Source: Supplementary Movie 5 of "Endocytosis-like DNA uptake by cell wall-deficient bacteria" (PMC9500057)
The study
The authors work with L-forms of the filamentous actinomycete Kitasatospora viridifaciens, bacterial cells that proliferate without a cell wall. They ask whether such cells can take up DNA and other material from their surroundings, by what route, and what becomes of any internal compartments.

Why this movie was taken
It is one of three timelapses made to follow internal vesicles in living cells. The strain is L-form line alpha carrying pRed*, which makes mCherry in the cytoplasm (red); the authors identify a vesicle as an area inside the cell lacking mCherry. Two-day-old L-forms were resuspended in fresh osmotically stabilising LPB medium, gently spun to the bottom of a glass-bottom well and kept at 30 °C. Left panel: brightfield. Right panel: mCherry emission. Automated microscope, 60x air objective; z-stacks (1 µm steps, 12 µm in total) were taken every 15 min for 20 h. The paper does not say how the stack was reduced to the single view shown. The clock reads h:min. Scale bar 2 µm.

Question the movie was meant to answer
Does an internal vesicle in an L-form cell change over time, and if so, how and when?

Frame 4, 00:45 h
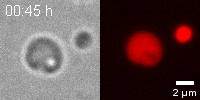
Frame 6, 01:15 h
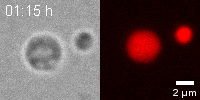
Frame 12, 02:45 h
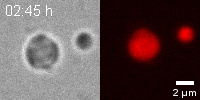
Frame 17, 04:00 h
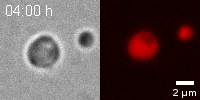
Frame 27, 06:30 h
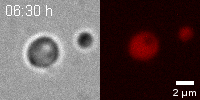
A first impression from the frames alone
A second compartment follows flattening of the surface and changes from an edge-reaching mCherry gap to an enclosed patch. Seen: one side flattens and a shoulder forms about 02:15. mCherry thins beneath it by 02:45, and a matching bright spot appears at 03:15-03:30. At 04:00 the dip is broad toward the edge; from about 04:45 it is a rounder patch with a thin mCherry band outside it. The shoulder rounds off over the same period. Inference: this order fits an inward fold that captures medium and seals over about 2 h, using membrane left in surplus as the cell shrinks. It is also roughly 1-2 h after the first vesicle was lost, when exocytic membrane addition could have supplied surplus area. No neck is resolved, and swelling of a pre-existing small compartment or a change in its depth would look similar.

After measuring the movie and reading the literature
Wall-less bacterium makes a second internal compartment
In one cell, within about an hour of losing an internal bubble, a shrinking wall-less bacterium developed a second one elsewhere: a broad shallow gap under the surface gathered into a round patch over about two hours, which fits inward folding of slack membrane, although no open mouth or closing was seen.

What cannot be shown comes first. In this movie no mouth, neck or sealing is resolved, nothing marks outside medium, and the cause of shrinkage is not recorded. One control went against the proposed cause: the small neighbour shrinks more than the large cell without any visible compartment.

What is seen, in one cell, is a real new structure. The first vesicle goes at 01:00-01:15. In the opposite, upper part of the cell the mCherry deficit is no larger than in the control sector at 01:30, rises from about 01:30-02:15, reaches 39 px2 by 03:45-04:00 and then holds. The same kind of measure detects the known first vesicle and its loss. Focus is steady and the large cell is unsaturated.

It starts as a shallow crescent beneath flattened facets and a shoulder, becomes two-lobed, and is one round patch by 04:30, with the total deficit unchanged in the last step. A bright brightfield spot follows about 45-60 min behind. A full-size vesicle rolling up from above or below is disfavoured, since the centre of the cell shows no dip beforehand.

The reported change from an edge-reaching gap to an enclosed patch is not established. Signal just inside the edge falls to 0.77 and returns only to 0.80-0.84; simulation shows that a closed vesicle and a narrow-necked pocket look alike, while a wide-open pit, about 0.2, is excluded.

Inward folding of slack membrane remains the best explanation, at about 57%. The outline shrinks while the compartment grows and stops when it stops, and the area lost is of the same order as the membrane needed. The main rival, about 28%, is that small vesicles already lining the membrane swelled or fused: electron microscopy in the paper shows such vesicles, and one of about 0.25 µm radius would escape my measure.

In Movie 6, the 1 comparable timelapse, a resolved open notch becomes an enclosed compartment over about five hours, though the paper calls that vesicle present from the start. No new vesicle was visible there after the loss, so renewal after loss stands at 1 of 2 cells and may be coincidence.

The paper proposes invagination, shows it once with dextran, and discusses surplus membrane. Listeria L-forms and deflated giant vesicles behave similarly. What is left as new is one unreported event and its course: a new case of a known kind. Timed dextran pulses, a membrane dye and fine z-stacks under controlled osmolarity would decide it.

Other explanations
1) Small peripheral vesicles or a flat cisterna, already there, swell and/or fuse (28%). For: Fig. 4f-q shows vesicles lining the membrane, clusters and protrusions in 3.5-4 µm cells; the two-lobed stage could be two vesicles merging; a flattened lens under the membrane fits the early profile. Simulation: a vesicle up to about 2-2.5 px radius (0.25 µm) gives only about 2-4 px2 and could hide at frame 7. Against: surface flattening at onset is not required by it.
2) A full-size vesicle moves or rolls into view (4%). For: centroid drifts about 58 deg; projection unknown. Against: new test, a vesicle at the top or bottom would leave a central dip of about 0.37-0.39 in a summed or blurred view (0.27 in the most favourable sectioned case), but centre/ring at frames 7-10 is 1.03-1.06.
3) Nucleoid or condensed material excluding mCherry (9%). The paper warns of such gaps in S-cells. Against: lens-like bright spot lasting to 20:00 and the surface change.
4) Noise, bleaching or focus (1%).
Cause, if folding: shrinkage shared with the neighbour (perhaps the medium concentrating) is favoured over membrane added by exocytosis, because the outline drops 9% in the frame of first-vesicle loss (1009 -> 914). Neither is tested.

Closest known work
Nearest: PMC9500057 (source, opened): same L-form line, same invagination-to-vesicle process, shown with dextran. Left as new: one unreported second compartment in Movie 5, its crescent-then-round course, and its timing with shrinkage.
PMC5123018 (passages opened): Listeria L-forms turn irregular through excess lipid synthesis and pinch off internal vesicles with outside fluid; other species, growth-driven rather than shrinking.
PMC10859933 (passages opened): hypertonic deflation of protein-free giant vesicles folds excess area into spherical inward buds; a later swelling step makes them internal vesicles. Nearest to the shrinkage mechanism; synthetic and within seconds to minutes.
Abstract openings only: PMC3368840 (Listeria vesicles holding cytoplasm), PMC7264237 and PMC7590531 (vacuoles in enlarging protoplasts).

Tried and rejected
Outer mCherry band as proof of closure: rejected (edge change 0.03-0.07; narrow neck and closed vesicle look alike).
Neighbour as a no-shrink control: came out against specificity. Its radius falls 8.5 -> 7.25 px (brightfield) and 8.06 -> 6.38 px (mCherry, partly saturated before frame 11); its changing contrast makes both soft.
Full-size vesicle rolling into view: tested and disfavoured.
Null sectors in a check averaged -20 px2: that reference ring contains the compartment itself, so it is not a valid null and is not used; the same bias makes early-frame values for the second site negative.
Late fading of the gap (about 36 to 9-21 px2 by frames 46-76, while the brightfield spot stays) goes against a stable sealed vesicle of fixed size, or reflects an unbleached background; unresolved. The outline also re-swells about 8% after frame 41.
Movie 6 outline fit is noisy from frame 20, with outliers at frames 7 and 21, and failed beyond frame 46; frames 1-4 are partly saturated. Movie 6 after vesicle loss was judged by eye, not measured.
mCherry conservation could not test volume loss because of bleaching.

